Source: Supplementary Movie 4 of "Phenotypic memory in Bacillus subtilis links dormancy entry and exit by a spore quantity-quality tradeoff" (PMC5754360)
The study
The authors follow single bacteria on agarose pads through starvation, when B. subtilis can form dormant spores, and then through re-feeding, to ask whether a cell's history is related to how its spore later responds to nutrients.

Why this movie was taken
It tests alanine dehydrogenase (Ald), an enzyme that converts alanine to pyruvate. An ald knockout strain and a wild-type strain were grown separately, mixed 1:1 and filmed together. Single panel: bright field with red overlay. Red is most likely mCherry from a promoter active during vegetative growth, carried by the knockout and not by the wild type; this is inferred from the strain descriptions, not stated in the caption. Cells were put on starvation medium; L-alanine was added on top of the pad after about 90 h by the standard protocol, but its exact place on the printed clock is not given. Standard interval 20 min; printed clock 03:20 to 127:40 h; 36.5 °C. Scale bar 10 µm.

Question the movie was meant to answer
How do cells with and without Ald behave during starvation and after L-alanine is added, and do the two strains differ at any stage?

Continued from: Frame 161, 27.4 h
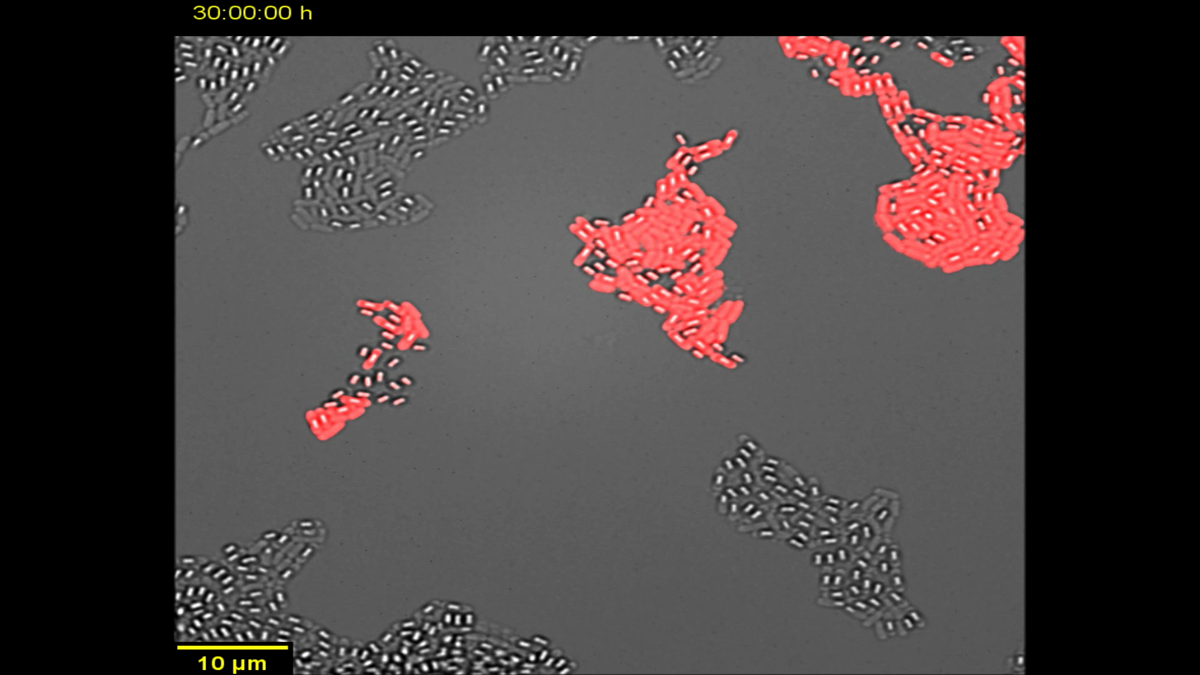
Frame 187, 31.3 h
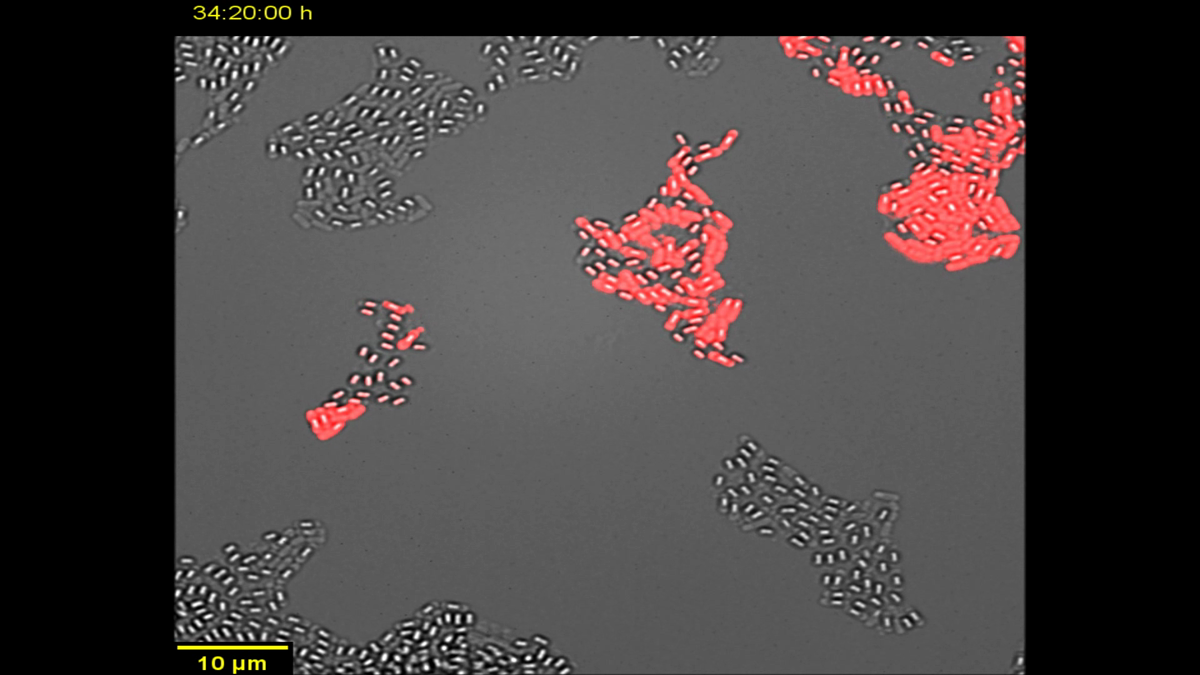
Mother-cell lysis now dominates the knockout, with two outcomes. In the neck of the upper-right family, mCherry disappears cell by cell from about 31:20, each loss leaving a refractile spore, so these mother cells completed their programme. The left family's upper arm does the same, mostly after 32:00, while its lower clump stays intact.

The centre of the central family fails differently. Packed cells without visible forespores begin losing mCherry by about 32:00, and by 34:20 a hole holds only faint residue where several had been. The absence of spores strengthens my earlier inference that some cells lyse without sporulating, probably because exhausted cells can no longer restrain their autolysins. Material from lysed neighbours evidently does not restart growth, as no outline expands.

Wild-type cell bodies fade further around persistent spores, although pale, spore-free cells remain at colony edges. Both strains therefore contain non-sporulating cells, and the spore-free lysis cannot yet be assigned to losing Ald. Free spores stay refractile and dormant.

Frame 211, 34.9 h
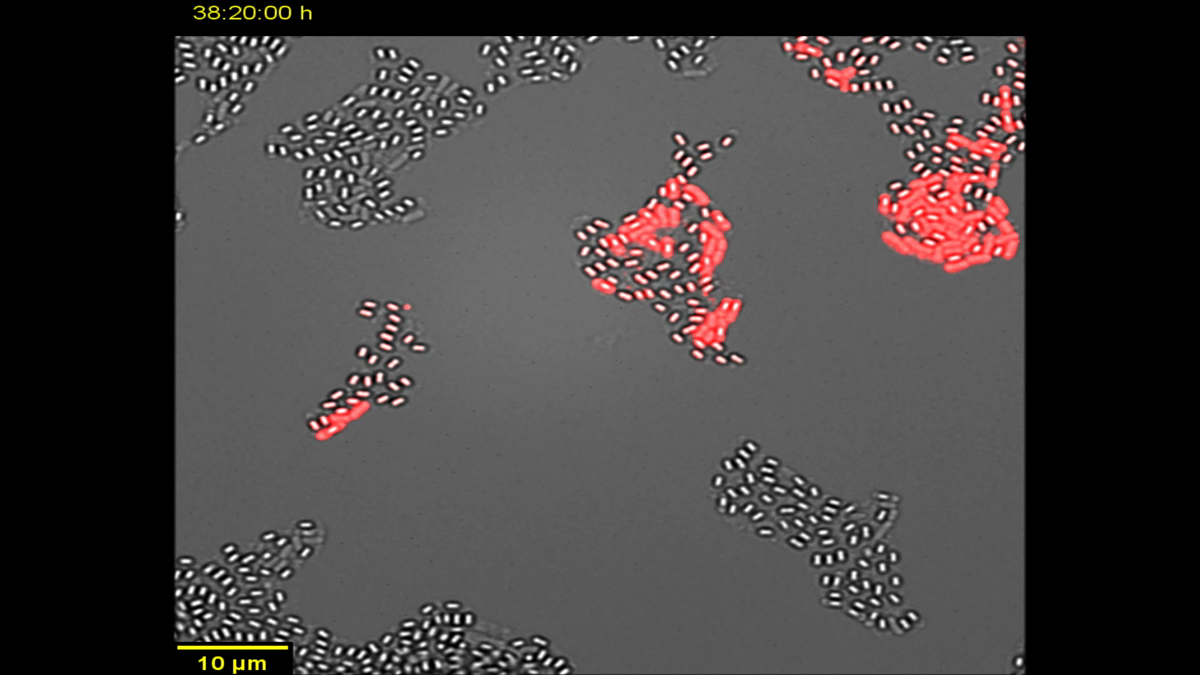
The knockout is completing mother-cell lysis, now mostly through productive spore release. In the central family, the remaining upper tail cells rupture by 36:20, and the lower left and bottom tip lose mCherry cell by cell, nearly every loss leaving a refractile spore. The left family's upper arm finishes by about 36:20 and its lower clump shrinks to a few marked cells. Spore-free lysis, prominent earlier in the central hole, is therefore probably the minority outcome, and some spores there may have been hidden by the overlay.

Timing still varies within families. The upper-right family's neck empties steadily, while its crowded lobe stays largely mCherry-rich apart from a small cleared pocket holding spores. Because that lobe grew and matured forespores late, its delayed lysis probably reflects late commitment, though crowding could contribute.

Wild-type spores stay put among fading bodies and a few pale edge cells. Free spores of both strains remain refractile, and their crisper rims at 38:20 reflect focus. With no wild-type lysis marker, the knockout's apparent lag remains unproven.

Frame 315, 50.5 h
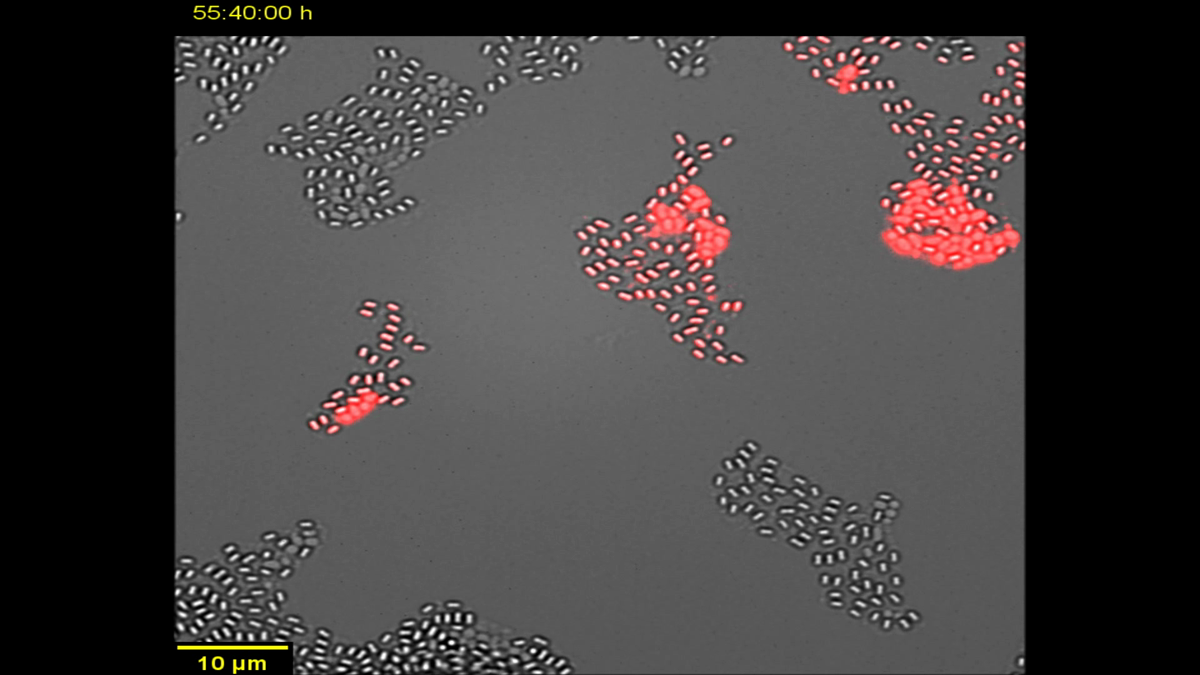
Productive spore release is tapering off in the knockout, while surviving cells of both strains that never formed visible spores lose their rod shape. The upper-right neck is nearly cleared of intact mother cells by 43:40, and the central family's lower tip between 47:00 and 50:20, leaving refractile spores. After that, few mother cells rupture, and the lobe stays mCherry-rich despite many enclosed forespores.

Pale wild-type rods, including the small group beside the lower-right colony, have become clusters of round bodies, some already by 45:00. Many knockout cells in the central family's upper half also shorten and round up while keeping mCherry, so their envelopes still retain protein. Weakening or partial digestion of the cell wall, which maintains rod shape, probably explains this. Because both strains do it, losing Ald is not required.

Free knockout spores carry mCherry over their cores throughout this interval, most visibly when the cores are less bright, whereas wild-type spores show none. Vegetatively made reporter is therefore probably packaged inside the spores. They remain dormant.

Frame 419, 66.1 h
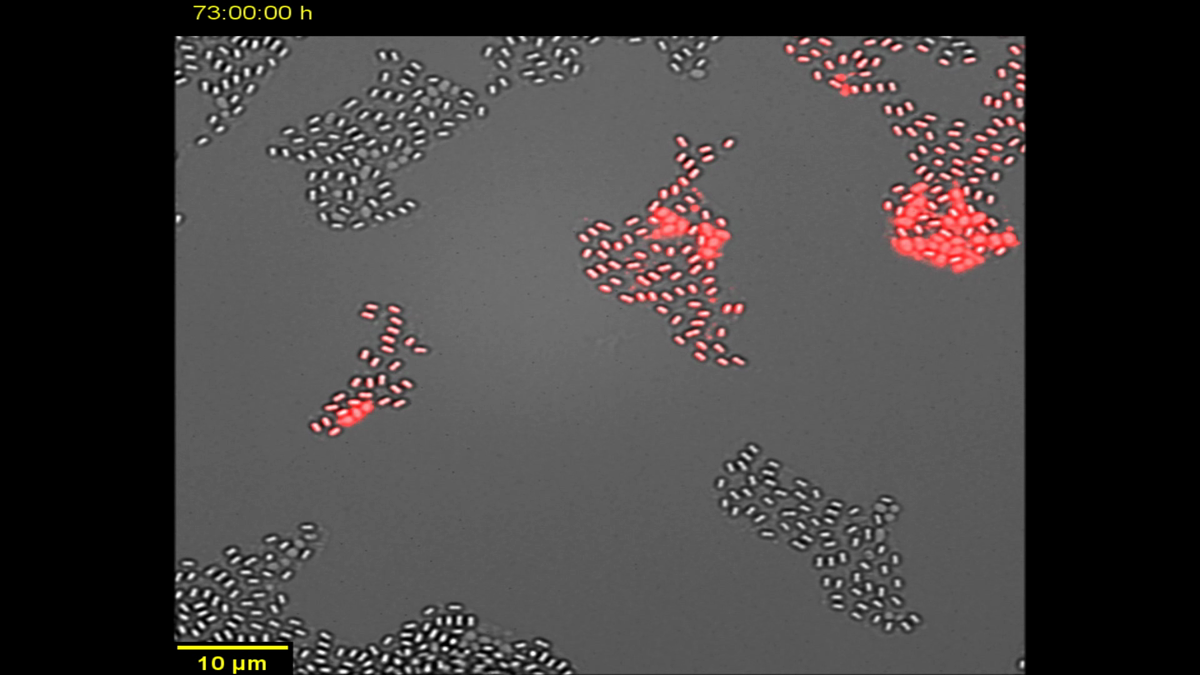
Both strains are losing the last of their non-dormant cells, slowly and in scattered steps, while their spores remain dormant. In the knockout's central family, the rounded mCherry-rich cells at the base of the upper tail shrink by 58:40 and are mostly gone by 61:20, leaving small mCherry specks and no obvious new spores. Much of the clump near the top of the upper-right family follows between 64:20 and 67:20. Rounding therefore seems to come before lysis in some cells. Weakened walls and exhausted energy reserves probably explain this, with the specks perhaps protein trapped in debris.

The upper-right lobe erodes more gradually: its edges become ragged and its enclosed spores stand out, though many rounded cells still hold mCherry. Wild-type round bodies also dwindle in the small group at the top edge but persist elsewhere, so this decline does not require loss of Ald.

Spores stay bright, and free knockout spores keep mCherry in their cores, supporting packaging. Nothing germinates or regrows, so there is no sign yet of an L-alanine response.

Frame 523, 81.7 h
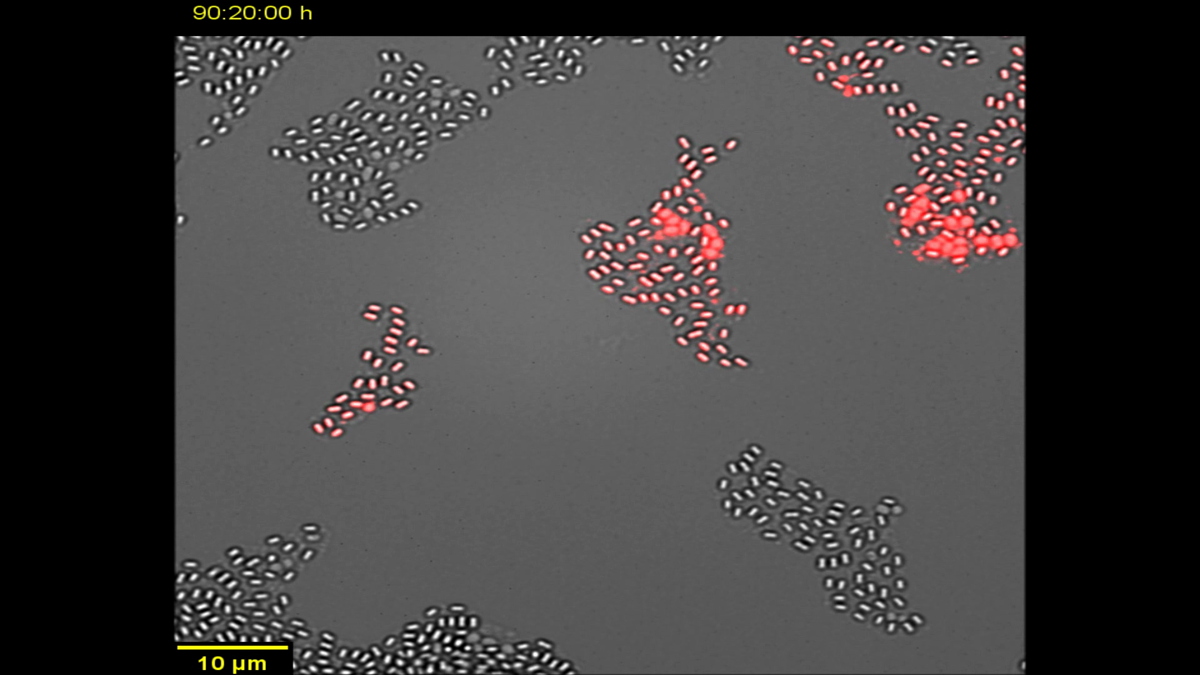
The starved population is being reduced almost entirely to dormant spores, as the last non-dormant cells of both strains break down. In the knockout, the left family's marked clump loses much of its mCherry by 76:00 and dwindles to about one rounded cell by 90:20. The upper-right lobe thins slowly, then its lower-left rim breaks up between 84:40 and 87:20, leaving scattered mCherry specks and few obvious new spores there. This favours lysis of exhausted, non-sporulating cells over productive release, with the specks probably protein held in envelope debris. Two central clumps change little, but retained mCherry shows only that their contents are held in, not that the cells are alive.

Wild-type round bodies also disappear, including the one in the small group at the top edge, so this decay does not depend on losing Ald. Spores of both strains stay refractile and in place, and knockout spores retain core mCherry. Up to 90:20, neither germination nor regrowth shows any response to L-alanine; whether it has been added yet is unclear.

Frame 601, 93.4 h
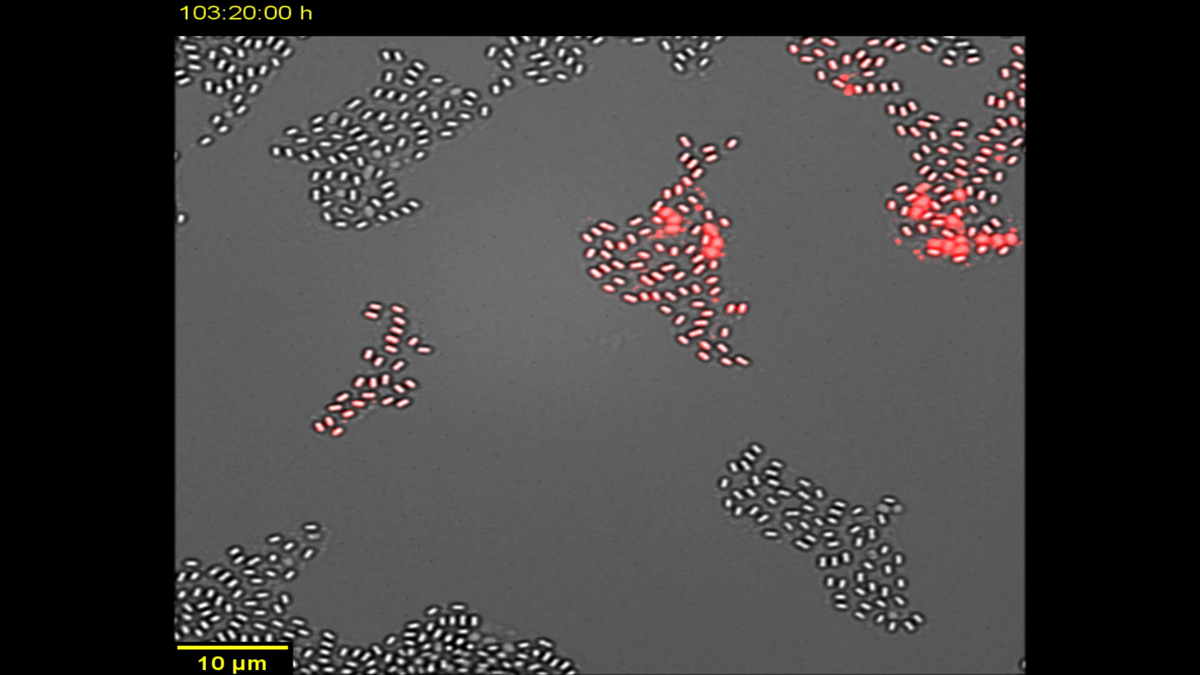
The spores of both strains remain fully dormant through 103:20, while the last non-dormant cells slowly decay. No spore of either strain clearly loses its refractile core, the change expected if cortex hydrolysis and core rehydration followed GerA activation, and none grows out. From other work, responsive spores usually germinate within minutes to a few hours of meeting L-alanine. Silence in both strains at once is therefore more likely to mean that it has not yet reached them than that losing Ald makes a difference, although a weak response cannot be excluded.

In the knockout, the left family's last mCherry-rich rounded cell disappears by 92:40, leaving only spores. The left-hand clump in the central family shrinks, and the upper-right lobe loses signal and peripheral specks, with no obvious new spores. Delayed lysis and slow breakdown of protein-filled remnants probably explain this. Free knockout spores retain core mCherry, so their packaged reporter persists. A few pale wild-type round bodies remain too.

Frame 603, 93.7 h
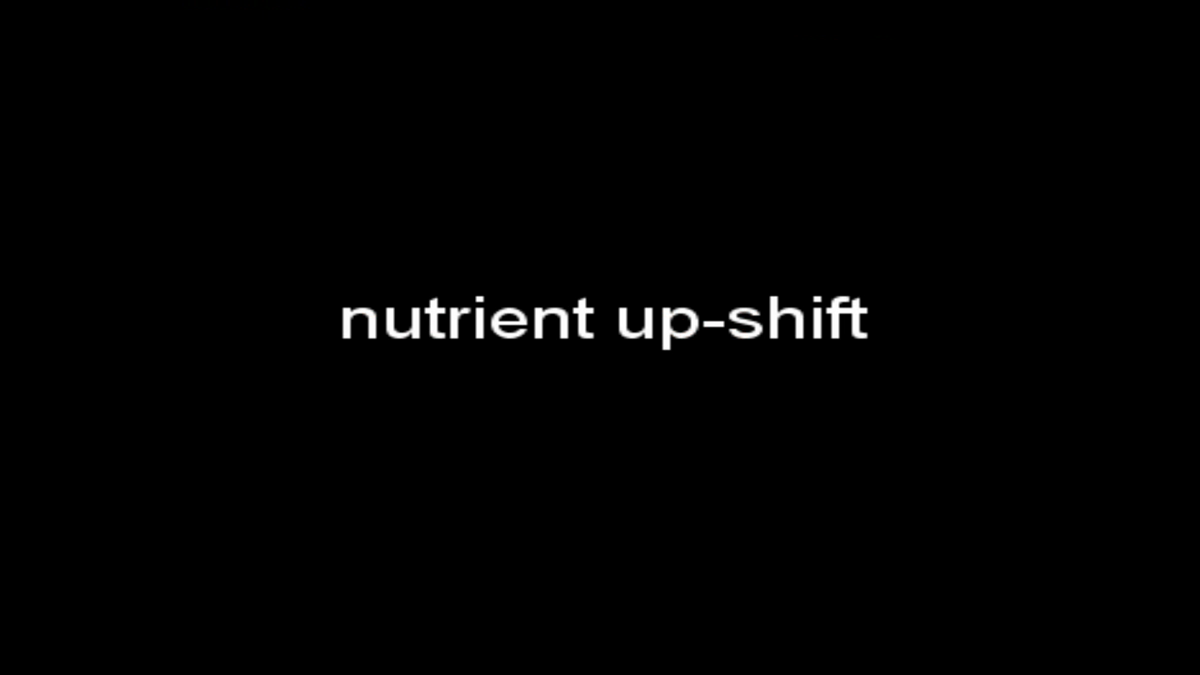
The spores of both strains now move from starvation to re-feeding: a "nutrient up-shift" card replaces the cells here, so no response is visible yet. From the protocol, the added nutrient is L-alanine. Its placement after 103:20 supports my earlier inference that the spores stayed dormant because they had not yet met it, so their silence until then says nothing about whether Ald matters for revival.

From other work, GerA senses L-alanine without needing Ald. Spores of both strains could therefore start germinating, each losing refractility as its cortex is hydrolysed and its core rehydrates. Ald could matter through the amount of enzyme packaged in the spore, or later, by turning alanine into pyruvate to fuel outgrowth. A strain difference in refractility loss would point to the first step, and one in elongation to the second. The remaining mCherry-rich clumps would show viability only if they regrow.

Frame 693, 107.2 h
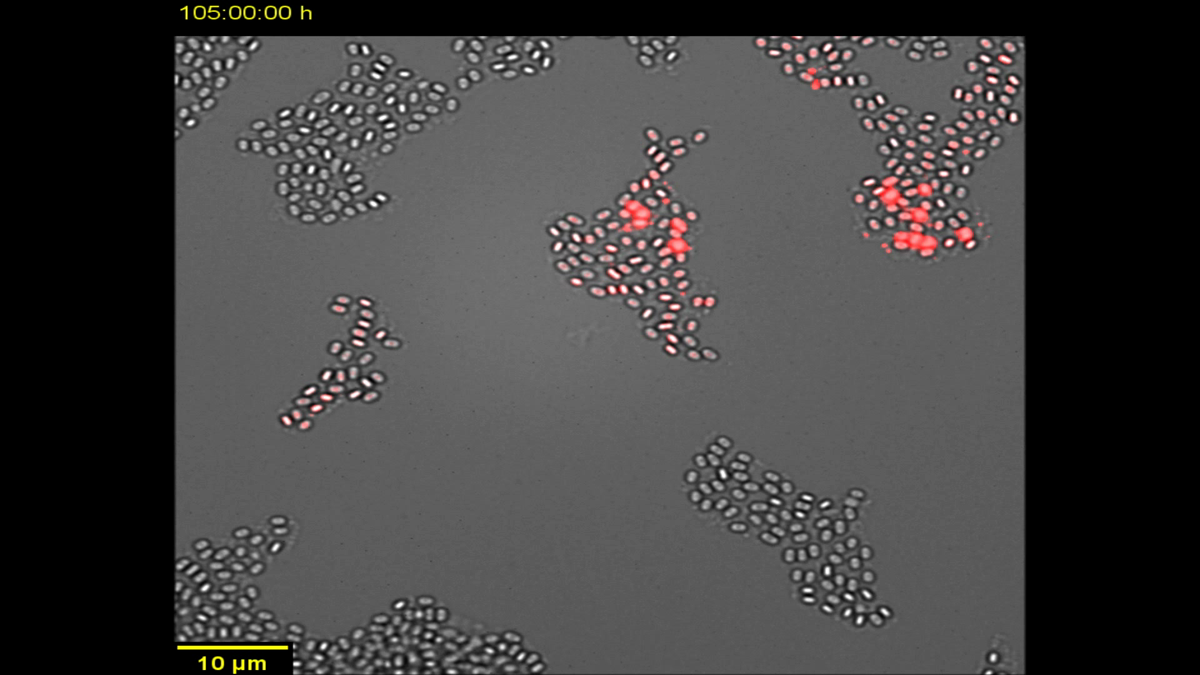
By 105:00 on the printed clock, spores of both strains are germinating. Within every family, most have dull, grey cores while immediate neighbours stay bright with dark rims. Such a spore-by-spore mosaic is hard to explain by focus, which earlier dimmed whole areas together. From other work, L-alanine binding to GerA triggers release of ions and dipicolinic acid; cortex hydrolysis then lets the core take up water and lose refractility.

The two strains have responded equally. About 72% of spores that were bright at 103:20 have dulled in the three main knockout families, and about 72% in the two best-isolated wild-type colonies. Groups differ within each strain: the left and central knockout families keep more bright spores, while the upper-right knockout family keeps fewer than the wild-type average. Losing Ald therefore neither prevents nor visibly slows this first step, as expected if GerA senses alanine without needing it to be metabolised. The reporter remains in dulled knockout cores, so it was packaged in the spore and is retained through core rehydration.

No spore of either strain has elongated, leaving Ald's role in outgrowth untested. The mCherry-rich rounded clumps show no regrowth either.

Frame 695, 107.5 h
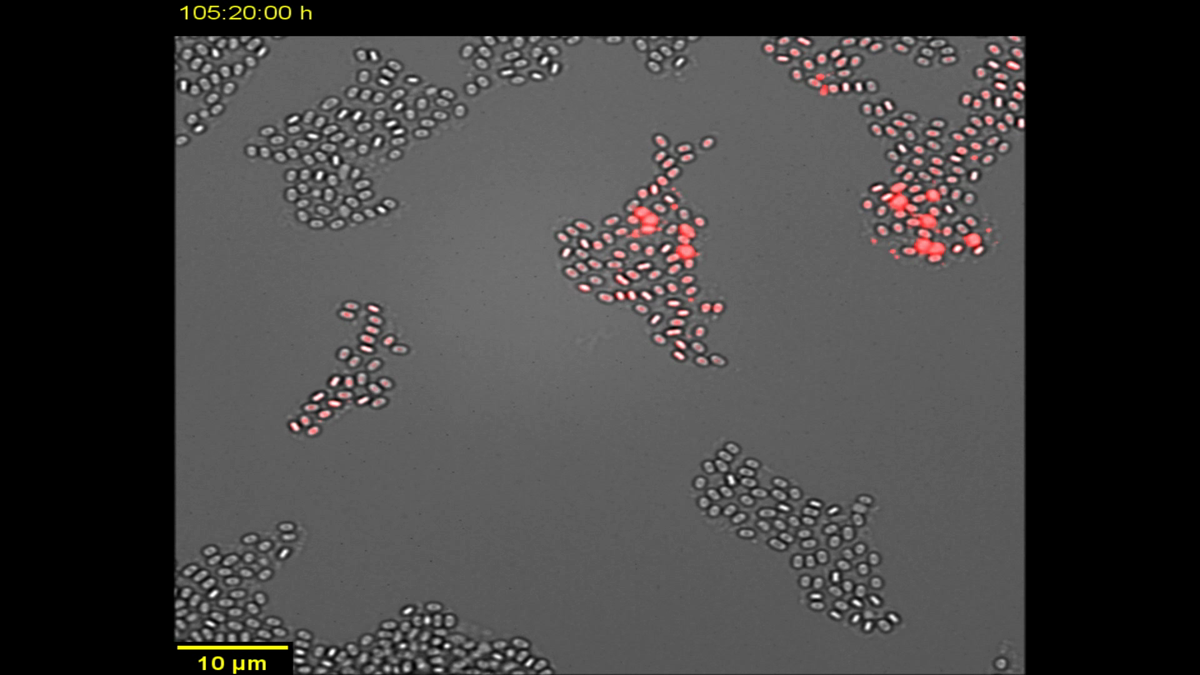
Germination is advancing one spore at a time in both strains, and new losses of refractility confirm the response to L-alanine. In the knockout's central family, three adjacent spores at the base of the upper tail's fork turn from bright to grey together within these 20 minutes. Spores just below them, and several in the lower tip, stay sharply refractile, so focus cannot explain it. Once GerA commits a spore, cortex hydrolysis and core rehydration probably finish quickly; the wide spread between spores lies mainly in the delay before commitment. Dulled knockout spores keep their core mCherry.

Wild type and knockout keep the same pace: 11 followed wild-type and 14 knockout spores dull in this step, bringing both to about 80%, and a scattered bright minority persists in each. Germination therefore needs no Ald, and any effect of losing it must come later. A few pale, swollen wild-type spores may be starting outgrowth; none has elongated.

In the upper-right lobe, one rounded mCherry-rich body vanishes, exposing a spore beside it. This suggests late rupture of a remnant rather than revival.

